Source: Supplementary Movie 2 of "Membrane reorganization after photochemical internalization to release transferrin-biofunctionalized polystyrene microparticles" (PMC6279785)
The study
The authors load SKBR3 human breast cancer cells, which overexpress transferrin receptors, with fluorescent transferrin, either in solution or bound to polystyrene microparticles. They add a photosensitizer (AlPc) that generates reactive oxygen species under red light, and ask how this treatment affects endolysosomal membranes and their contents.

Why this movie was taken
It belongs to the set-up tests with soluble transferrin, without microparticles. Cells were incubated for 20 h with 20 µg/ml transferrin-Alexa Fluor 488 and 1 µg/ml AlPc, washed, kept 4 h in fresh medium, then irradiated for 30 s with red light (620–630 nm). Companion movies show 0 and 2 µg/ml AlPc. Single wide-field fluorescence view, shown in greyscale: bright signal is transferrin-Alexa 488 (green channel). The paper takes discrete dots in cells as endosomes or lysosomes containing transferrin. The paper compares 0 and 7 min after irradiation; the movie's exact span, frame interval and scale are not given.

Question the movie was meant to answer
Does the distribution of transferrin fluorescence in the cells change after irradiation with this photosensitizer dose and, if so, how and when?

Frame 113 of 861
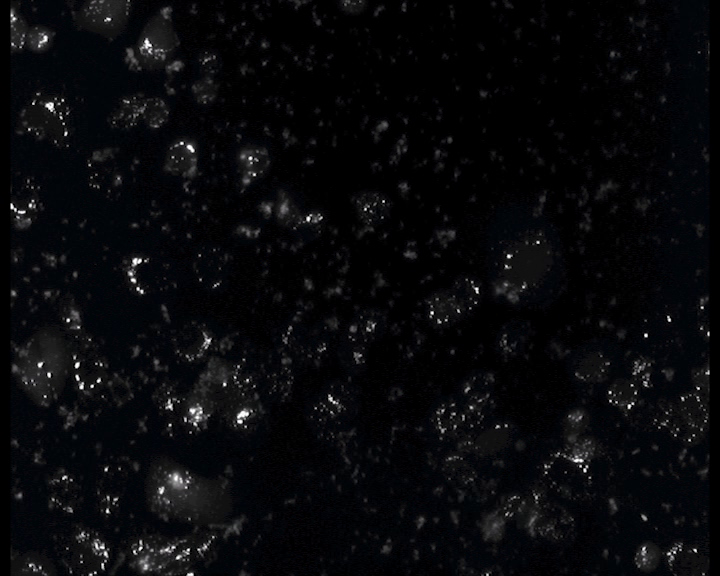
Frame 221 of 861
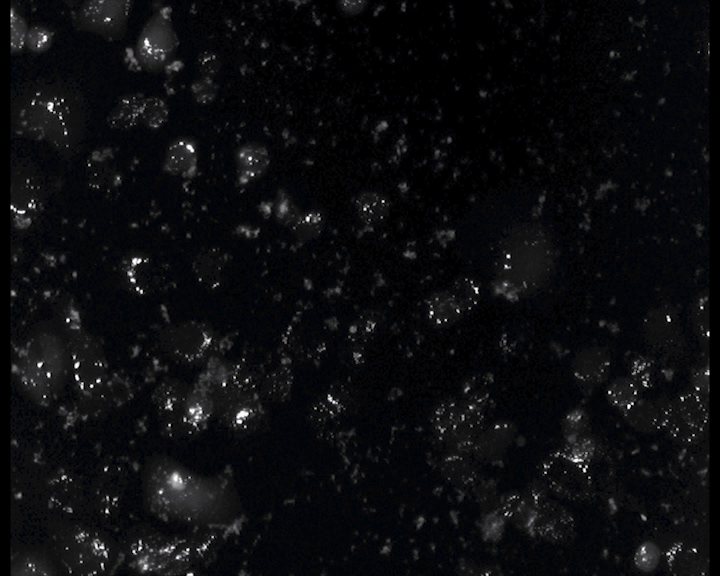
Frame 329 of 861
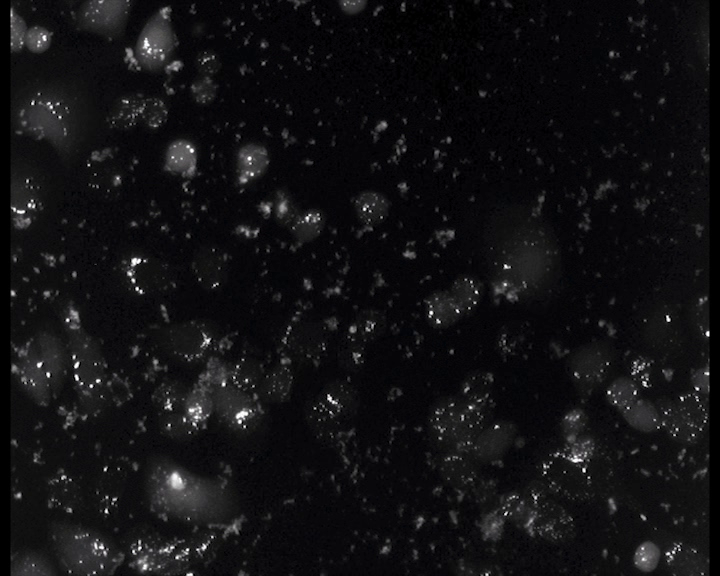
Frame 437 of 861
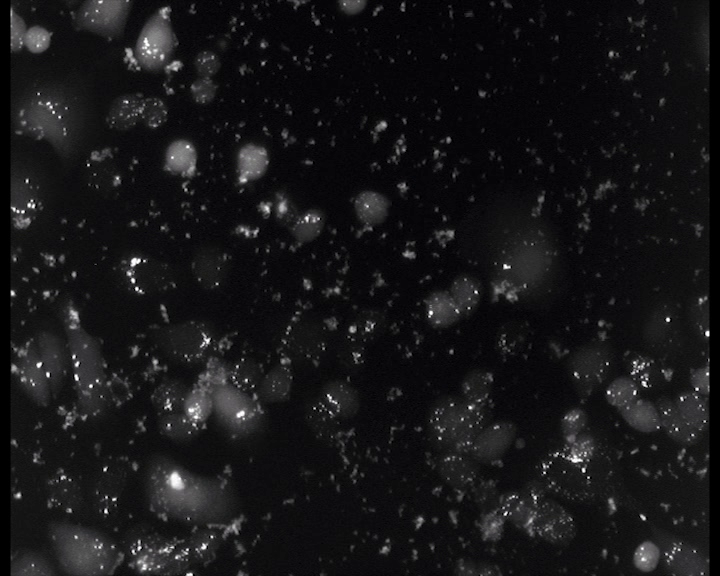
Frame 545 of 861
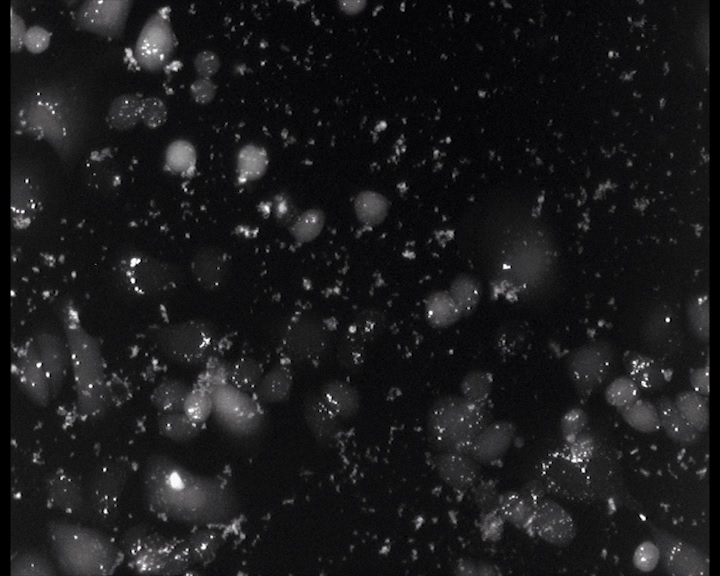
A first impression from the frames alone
Release is strongly asynchronous between cells and between compartments of one cell. Some cells glow by frame 113, most by 329 to 437, and the crescent cell only from about 545, although all share one dish and one light field. Within single cells, puncta vanish one or a few at a time: the round cell of the right-hand pair keeps a last bright dot until about 738 and loses it by about 787. Each membrane may have its own damage threshold, set by AlPc load, compartment age, membrane composition or repair. No spreading wave across the field is evident.

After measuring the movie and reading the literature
Vesicles burst one by one after light
In 25 of 27 hand-marked cells from two photosensitizer-treated dishes, fluorescent vesicles vanished abruptly at different times spread over at least 100 movie frames, rather than all at once after the light pulse.

The tests that would establish the cause cannot be run here: photosensitizer was not imaged, repair was not perturbed, and no dish was kept dark between exposures. The proposed separate damage threshold per membrane is therefore undecided.

What is seen is that vesicles empty abruptly at different times. In the main movie 171 of 506 tracked spots fall in one step, against 6 of 419 without photosensitizer and 170 of 342 at the higher dose. In three cells examined closely, most steps take 0-4 frames. In cells marked by hand, losses spread over at least 100 frames in 11 of 13 cells, and in 14 of 14 at the higher dose. Cells fill faster when a spot is lost, which supports release rather than loss of focus. There is no wave across the field.

Not every vesicle behaves so. Of 322 spots inside automatic cell outlines, 138 dropped abruptly, 56 dimmed without a clear step, 61 brightened like extracellular deposits and 67 persisted. In the control 71 of 419 spots also ended dim, so dimming alone is not evidence of release.

Which cell a vesicle sits in has an uncertain effect: intraclass correlation 0.22 (95% -0.05 to 0.53, p=0.017) in the main movie and 0.09 (-0.10 to 0.29, p=0.09) at the higher dose. Within-cell spread is certain; a moderate cell effect is not excluded.

Parts of the first reading were wrong. The crescent cell glows from about frame 245, not 545. The round cell's central dot goes between 721 and 741, and rim spots remain. Glow timing by eye is unreliable because early frames are clipped to black and deposits outside cells brighten 2.7-fold, which does not happen in the control. Correcting for this shifts and widens fill times.

Initial spot brightness barely predicts loss. Random failure, or added damage from the blue imaging light, would fit as well as fixed thresholds. A neighbour effect appears in hand-marked cells only at the higher dose (p=0.005) and not in the main movie (p=0.56), so I do not claim it.

The paper counts dots at 0 and 7 minutes; its Figure 1 shows mixed cells but no timing, and the supplement gives only captions. PMC4685267 already timed 204 abrupt endosome disruptions after light. What remains new is the same behaviour with free AlPc and transferrin in SKBR3 cells, plus an imprecise estimate of the cell's share.

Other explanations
1. Common-mode brightening shapes apparent fill times. For: deposits outside cells rise 2.7x and 3.3x, control 0.92x. Against camera gain: the median punctum level just before loss is 0.98x its start. It cannot produce downward steps. About 75% as a contributor to fill times, <3% for step losses. Its cause (AlPc photophysics) is inferred.
2. Continuing damage by blue imaging light in AlPc-loaded cells spreads out the losses. For: losses continue through the record, hazard rising to frames 300-600. The 0-AlPc control does not test this. No dark-interval control. About 40% as a contributor; not excludable.
3. Uneven light or a wave. No position correlation in main; in movie 3 loss time vs x is rho -0.14, p=0.066 and raw fill time vs x rho -0.28, p=0.03, gone after correction (rho 0.01). <5%.
4. Motion, focus or bleaching. Control step rate 1.4%, though 17% of control spots end dim. <5% for the steps.
5. Local spread between neighbouring vesicles. Automatic labels: 6-20 px pairs closer in time in both movies. Hand-marked cells: absent in main (p=0.56), present in movie 3 (p=0.005); small labels likewise (p=0.35, p<0.001). About 8%.

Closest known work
PMC4685267 (opened), nearest. CHO cells, carrier-linked dye, RNA cargo: dots empty within a few seconds, at seconds to minutes after irradiation; 204 disruptions timed, 74% within 0-90 s (Fig. 5C, from text). Same: abrupt, asynchronous single-endosome loss with cytosolic dispersal. Left as new: free AlPc with transferrin in SKBR3, and a within- versus between-cell estimate (imprecise).
PMC3056768 (opened): TMR-TAT escapes individual endosomes over seconds of light.
PMC7793540 (opened by keyword): review; nothing on timing seen in the passages returned.
de Bruin 2008, 'Dynamics of photoinduced endosomal release of polyplexes' (free TPPS2a, dextran-Alexa 488): not opened, known only from its citation in PMC4685267; may already contain this result.

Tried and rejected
- First analysis run returned no output; replaced by a check.
- Uncorrected half-fill times as a measure of asynchrony: confounded by brightening. The correction is unstable in a few dim cells and assumes shared photophysics.
- 'Cell identity says little': narrowed after hand-marking cells, because confidence limits reach 0.53 and automatic labels merge cells.
- Neighbour effect: significant with automatic labels in both movies, lost in the main movie with small labels or hand-marked cells.
- Same-cell bursts: pairs within 10 frames 5.1% vs 4.5% shuffled (main), 5.3% vs 5.0% (movie 3).
- Neighbouring cells filling together: p=0.25, 0.16.
- Final dimming as release criterion: rejected, 71/419 in control.
- Time in seconds unknown; results stay in frames.
- Hand-marked cells are circles drawn by eye on the maps of a check, with loss-time colours visible, so not blind.

